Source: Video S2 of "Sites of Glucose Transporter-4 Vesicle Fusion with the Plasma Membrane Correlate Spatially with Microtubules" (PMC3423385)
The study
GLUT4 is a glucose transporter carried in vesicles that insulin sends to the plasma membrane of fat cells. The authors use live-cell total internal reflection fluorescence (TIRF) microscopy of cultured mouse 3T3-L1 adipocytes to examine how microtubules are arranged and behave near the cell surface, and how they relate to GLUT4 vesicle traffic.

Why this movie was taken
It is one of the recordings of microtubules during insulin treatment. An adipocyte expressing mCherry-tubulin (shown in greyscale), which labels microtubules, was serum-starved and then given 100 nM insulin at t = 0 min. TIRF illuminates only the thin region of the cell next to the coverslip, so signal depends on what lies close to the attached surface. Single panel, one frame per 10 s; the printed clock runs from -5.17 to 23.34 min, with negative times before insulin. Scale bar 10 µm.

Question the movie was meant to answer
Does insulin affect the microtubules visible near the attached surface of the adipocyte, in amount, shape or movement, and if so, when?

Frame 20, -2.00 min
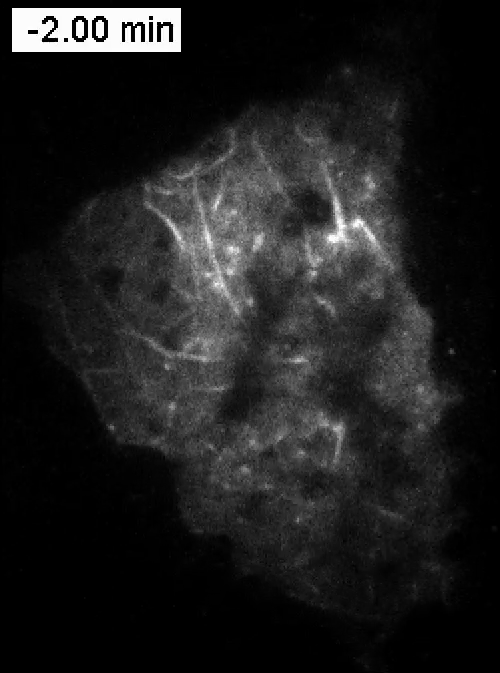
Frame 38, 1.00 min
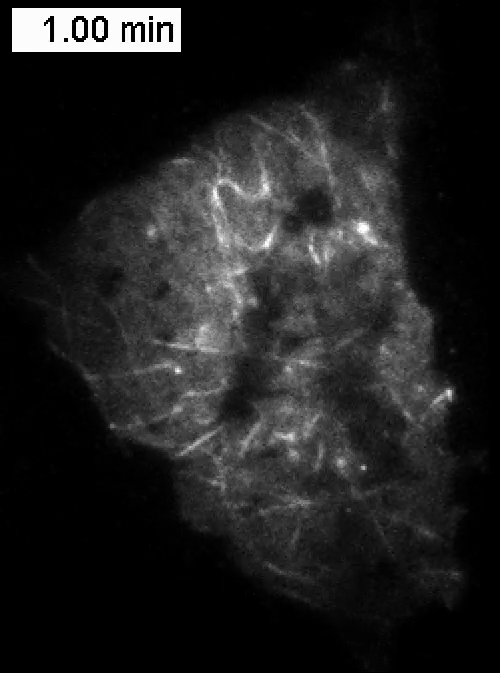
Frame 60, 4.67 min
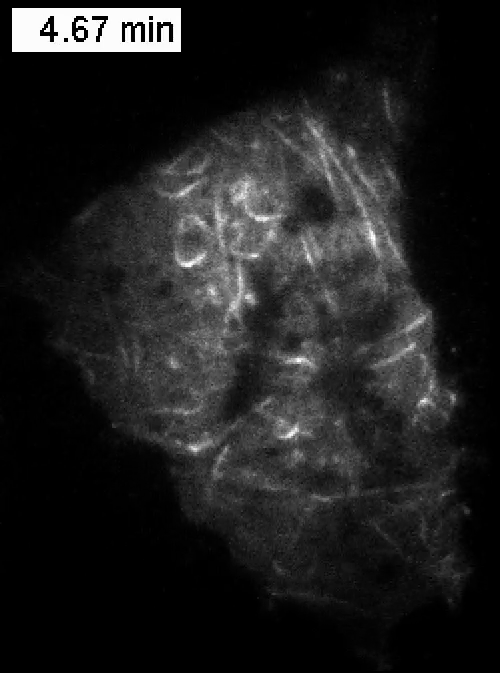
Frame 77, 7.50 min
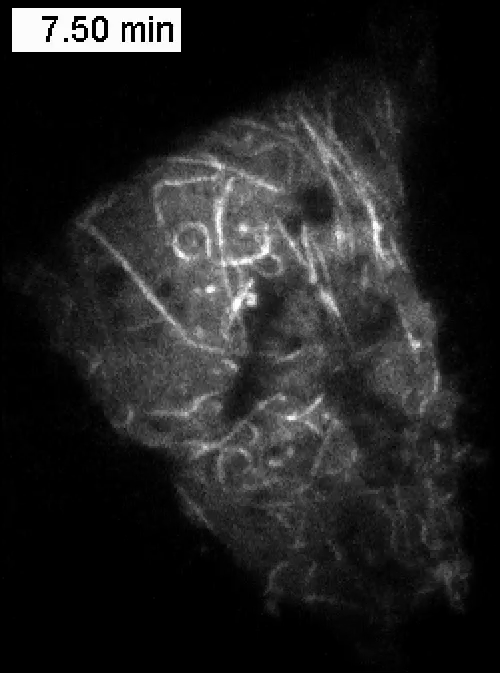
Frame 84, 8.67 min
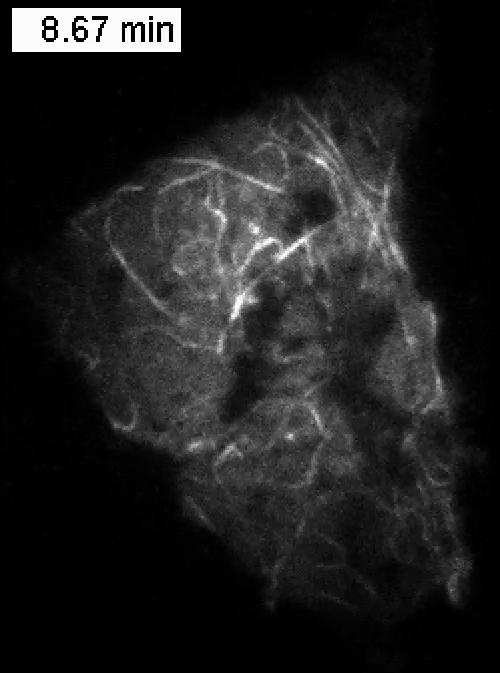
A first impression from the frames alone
A stationary bright tubulin punctum sits where successive filaments start, bend or converge, from before insulin to the end. Seen: a compact mCherry-tubulin spot, at times a tiny curl or doublet, recurs at nearly the same place in sampled frames 10, 15, 20, 25, 30, 49-93, 123-139 and, less clearly, later. Meanwhile the narrow stalk under the loops (49-74), the foot of the arched filament (88-132) and the long strand (from 137) lie beside it in turn. The notes date the junction here only from 15.67 min and treat compact spots mainly as mobile or end-on microtubules. Established: adipocytes can have non-centrosomal arrays, and cortical anchors or minus-end complexes can hold microtubules. Inference: this could be a fixed anchoring or nucleating site, or a centrosome near the ventral membrane, that was present before the dense array. A stable tubulin aggregate or the permanently end-on tip of a steep microtubule is also possible. Sampled frames cannot prove that it is one continuous object.

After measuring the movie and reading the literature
A fixed tubulin spot that filaments mostly ignore
In one fat cell, a tiny bright tubulin spot, seen as two spots for about seven minutes, stays in place for 28 minutes while microtubules come and go beside it, and it does not measurably act as the place they grow from.

What the object is cannot be tested here, because no centrosome marker was imaged, and the tests for an organizing site came out mainly against it.

The dot itself is real. In 1 of 1 insulin-treated cell, every-frame crops show it from before insulin to the end. It was linked in 168 of 171 frames with a typical step of 68 nm. Of all places in the cell, it most often holds a round spot, 93-98% of frames against 60-77% for the next, at the two looser thresholds. It is faint and overlapped around frames 91-120, the weakest stretch.

It appears as two dots in 36 of 41 frames between 41 and 81, equal to the highest of 300 random places. But it is double in only 15 of the other 131 frames, and other bright places have as many double peaks over the whole movie. A second adipocyte, in the nocodazole movie, has a similar stationary pair: the upper spot in 71 of 71 frames, both in 70, spaced about 0.8 µm, while most filaments disappear. It loses half its contrast, and the threshold there was permissive. No equivalent was seen in the EMTB movie. A centriole pair explains a fixed, sometimes paired, drug-resistant tubulin body, but an aggregate is nearly as likely.

That filaments start or converge there is largely not supported. Most pass about 1 µm to one side. Ends near it reach the 97th percentile of cell positions, but the 87th-92nd at equal filament density. The part in favour is frames 34-80, at the 98th matched percentile; before insulin it is the 42nd. New ends are rarer than at random sites (5th percentile), and neighbouring filaments show no radial arrangement (0.620 against 0.637 for none). Microtubules growing upward would be invisible in TIRF, so a centrosome active deeper in the cell is not excluded. The rim of a dark area in a filament-rich region, with one late filament ending at the spot, may explain the impression.

The passages of the paper that I read do not discuss the spot. Figure 3A shows it as an untraced dot; Figure 2 plots only averages. The nearest paper opened, PMC6698575, reports inactive centrosomes in about half of 3T3 fibroblasts. What is left as new is a persistent tubulin spot at the attached surface of an adipocyte that does not organize the surface array. Staining for centrin or pericentrin in the same cell would decide its identity.

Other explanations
1. Tubulin/mCherry aggregate, or mCherry in a membrane-near lysosome. For: overexpressed probe, compact, immobile, drug-resistant, no filament emission, doublet only part-time, extra stationary spots in S9. Against: similar paired appearance in two cells; 28 min of immobility is long for a lysosome. 0.35.
2. Tip of a steep stable microtubule at a fixed entry portal, as the paper describes for Video S4. For: short hook and late branch at the spot; doublet appears when the stalk is nearby. Against: next most persistent spots occupy their sites far less; the S9 pair outlasts most filaments, though stable microtubules can resist 2 µM nocodazole. 0.17.
3. Cortical anchor or minus-end complex. For: excess ends in frames 34-80. Against: absent before insulin, modest after density matching; need not be tubulin-bright. 0.05.
4. Unrelated spots or camera artefact: against, checks. 0.01.
Apparent convergence is probably because the spot lies on the rim of a dark area in a filament-rich part of the cell (inference).

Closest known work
PMC6698575 (passages opened): 3T3 fibroblasts, in about half of which the centrosome is not an active organizer; same idea, but EB3 in fibroblasts. PMC3423385 (source, opened): the dot is present in Fig. 3A but not discussed; reports fixed microtubule entry points in Video S4. Search results only, not opened: PMC7349303, PMC7725499, PMC8523159 (centrosome attenuation in muscle), PMC7921120 (transient primary cilium in 3T3-L1 differentiation). Left as new: a persistent tubulin spot, at times paired, at the attached surface of an adipocyte, not organizing the surface array; its identity as a centrosome is not shown. None of the results listed by my searches was such a report.

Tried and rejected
Organizer tests: endpoint density with edge and density controls, new ends and radial alignment (the aster check used ideal coordinates, not an image) - only a modest endpoint excess, confined largely to frames 34-80. Permanent doublet: rejected, 15 of 131 frames outside 41-81. Doublet unique to the site over the whole movie: rejected. Insulin dependence: present before insulin, no lasting contrast rise. Focus: correlation with sharpness 0.17. Drift: about 1 px or less per 10 frames, no duplicate frames. S6 and S9 persistence ranking saturated. A check returned nothing; shortened rerun in a check.

